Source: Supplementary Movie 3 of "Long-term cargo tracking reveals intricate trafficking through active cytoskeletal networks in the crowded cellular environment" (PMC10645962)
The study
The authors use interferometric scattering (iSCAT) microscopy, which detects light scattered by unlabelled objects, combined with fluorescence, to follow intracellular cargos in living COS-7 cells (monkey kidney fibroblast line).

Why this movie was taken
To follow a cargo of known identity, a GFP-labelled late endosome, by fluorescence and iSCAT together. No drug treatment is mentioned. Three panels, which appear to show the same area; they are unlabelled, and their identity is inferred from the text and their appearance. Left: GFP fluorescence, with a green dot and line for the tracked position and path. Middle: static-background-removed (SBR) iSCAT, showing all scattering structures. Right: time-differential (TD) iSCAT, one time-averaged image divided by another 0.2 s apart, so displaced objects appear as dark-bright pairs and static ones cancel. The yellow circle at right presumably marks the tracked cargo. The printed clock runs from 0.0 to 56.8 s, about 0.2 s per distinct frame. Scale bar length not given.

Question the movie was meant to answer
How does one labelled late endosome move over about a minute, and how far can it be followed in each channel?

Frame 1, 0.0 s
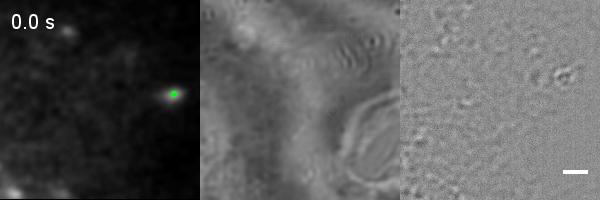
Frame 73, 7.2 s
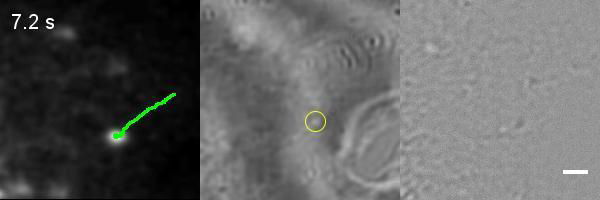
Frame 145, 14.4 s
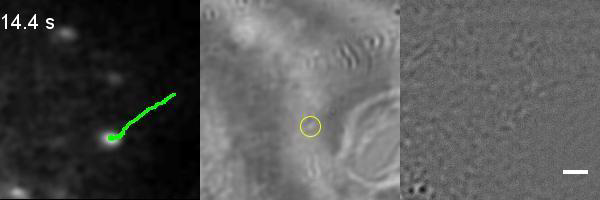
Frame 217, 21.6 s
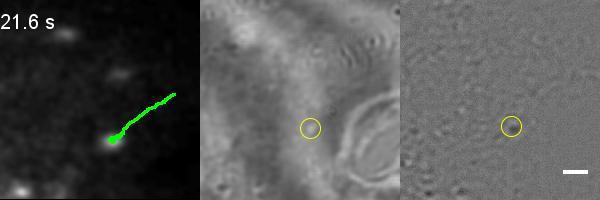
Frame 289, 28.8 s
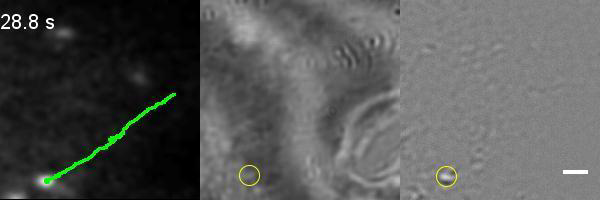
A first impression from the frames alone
Most of the long path falls into two orientations, as if the endosome moved on a coarse grid of tracks. Seen: the opening run, the second run and the final run lie along one axis to within several degrees, although they are separated by an 18 s pause, a reversal and a sideways displacement. The steep run before the hesitation and its continuation after it form a second axis. They are nearly parallel but shifted sideways by about half a GFP spot width. The small oblique hop between them is roughly, less exactly, along the first axis. The main exception is the short bent segment leading to the parking site. The notes mention only that the opening and final runs are antiparallel. Inference: two crossing families of aligned microtubules would give this, with the hop as a transfer between neighbouring parallel tracks. Cell shape or a few curved filaments could also do so.

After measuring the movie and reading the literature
Endosome path favours two directions, not a grid
One late endosome made about two thirds of its trip along two directions, which could still be chance but more likely reflects a few local tracks, since one of the 13 other endosomes plotted in that cell ran along nearly the same steep line.

The decisive tests are missing: microtubules were not labelled in this cell, no nocodazole was applied to it, and I could not recover unlabelled cargo tracks here. The one test available, other endosomes in the same cell, went against a cell-wide grid.

The path, one endosome in one movie, does favour two directions. Green line and TD circles agree on the main runs. The opening and second runs lie at 35° and 30° in the fluorescence panel and 42° and 38° in the TD panel. They continue each other with an offset of only 1-2 pixels, so this is one track resumed, not a direction chosen twice. The two steep runs (83° and 76°; 85° and 82° in TD) are displaced by about 0.3 µm. The final run starts parallel to the first axis (34°, 38°), then steepens (44°, 67°). The hop is too short for an angle, and the panels disagree on the return from the parking site (39°, 19°). Two thirds of the length lies within 10° of the two axes, a third does not. Allowing one exception, random segments look this ordered in 10-15% of cases. The two panels differ in aspect ratio, so printed angles should not be compared between them.

Supplementary Fig. 13d plots fourteen endosomes, this one as number 4. One of the other thirteen, number 3, travels beside number 4's first steep run and nearly on its second, with a branch close to the start of the final run. In rough hand digitisation of seven of the thirteen, the two neighbours (3 and 14) have 60% of their length in the two bands, against 22% if uniform; the five elsewhere have 29%. The neighbours were grouped after seeing the figure, and six endosomes were not digitised. Number 9, beside the parking site, shows neither axis clearly.

My reading, about 65% likely, is a few local tracks, at least one shared with number 3, between which the endosome turned. The near-shared line is seen at diffraction-limited resolution. The transfer at the hop, the identity of the tracks and the cause of the directions are untested. Microtubules are likely because in other experiments the authors match cargo paths to labelled microtubules and report reduced traffic under nocodazole.

The authors already plot this trajectory and say that it aligns with the cargo-derived network. Preferred and locally aligned microtubules are known. None of the four other movies opened could test the claim. What remains is a measured ordinary case and one untested lead, the possible lane change.

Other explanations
1. Chance grouping of a few straight segments: about 17%. FOR: 10-15% probability once one segment may be discarded; late final run off axis; axes chosen after the fact. AGAINST: spatial overlap with LE #3.
2. One or two curved filaments or bundles: about 10%, not cleanly separable from the best explanation. FOR: the final run bends; the bent segment joins the second run smoothly. AGAINST: sharp corners at 41.8 and 51.7 s, by eye on the path.
3. Cell-wide coarse grid of two microtubule families: about 5%. FOR: #3 and #14 share the directions; #12 has a steep run and #2 a run near 37°. AGAINST: the five digitised endosomes elsewhere give 29% against 22% at ±10° and 36% against 33% at ±15°, with many segments at 100-180°. This is the first reader's own refuting condition.
4. Display or tracking artefact: about 3%. FOR: panels differ in aspect and in the return segment. AGAINST: parallelism seen in GFP and TD tracks; axes not along pixel rows or columns.
Local cell shape could set the directions under any track explanation; not measured.

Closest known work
Nearest is the source paper, PMC10645962 (opened): same trajectory, drawn beside LE #3 and said to align with the cargo-derived network. Left as new: only the measured angles, the 0.3 µm offset and the panel aspect difference.
PMC2749942 (opened, passages): kinesin-1 motors in COS cells prefer a subset of microtubules; same in preferred tracks, differs in using single motors, no endosome directions.
PMC11697242 (opened, passages): fibroblast microtubules are radial inside and parallel to the edge at the rim; an ordinary source of local directions, no cargo.
PMC5461480 (abstract only): cargo goes straight, turns or stops at actin intersections in vitro with myosin Va.
The source paper cites earlier work on cargo at cytoskeletal junctions (refs 7, 8, 13); those papers were not retrieved.

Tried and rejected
Gaussian fitting of the GFP spot failed in the later part of the movie, where the green line covers the spot and the fit was lost to the bottom-left spots; replaced by line growth and circle centres. Structure-tensor orientation of Movies 6 and 7 peaked at 0 and 90° before and after nocodazole, a pixel-grid artefact, not used. TD variance projection gave no usable tracks of unlabelled cargos. Stage drift was not measured separately.

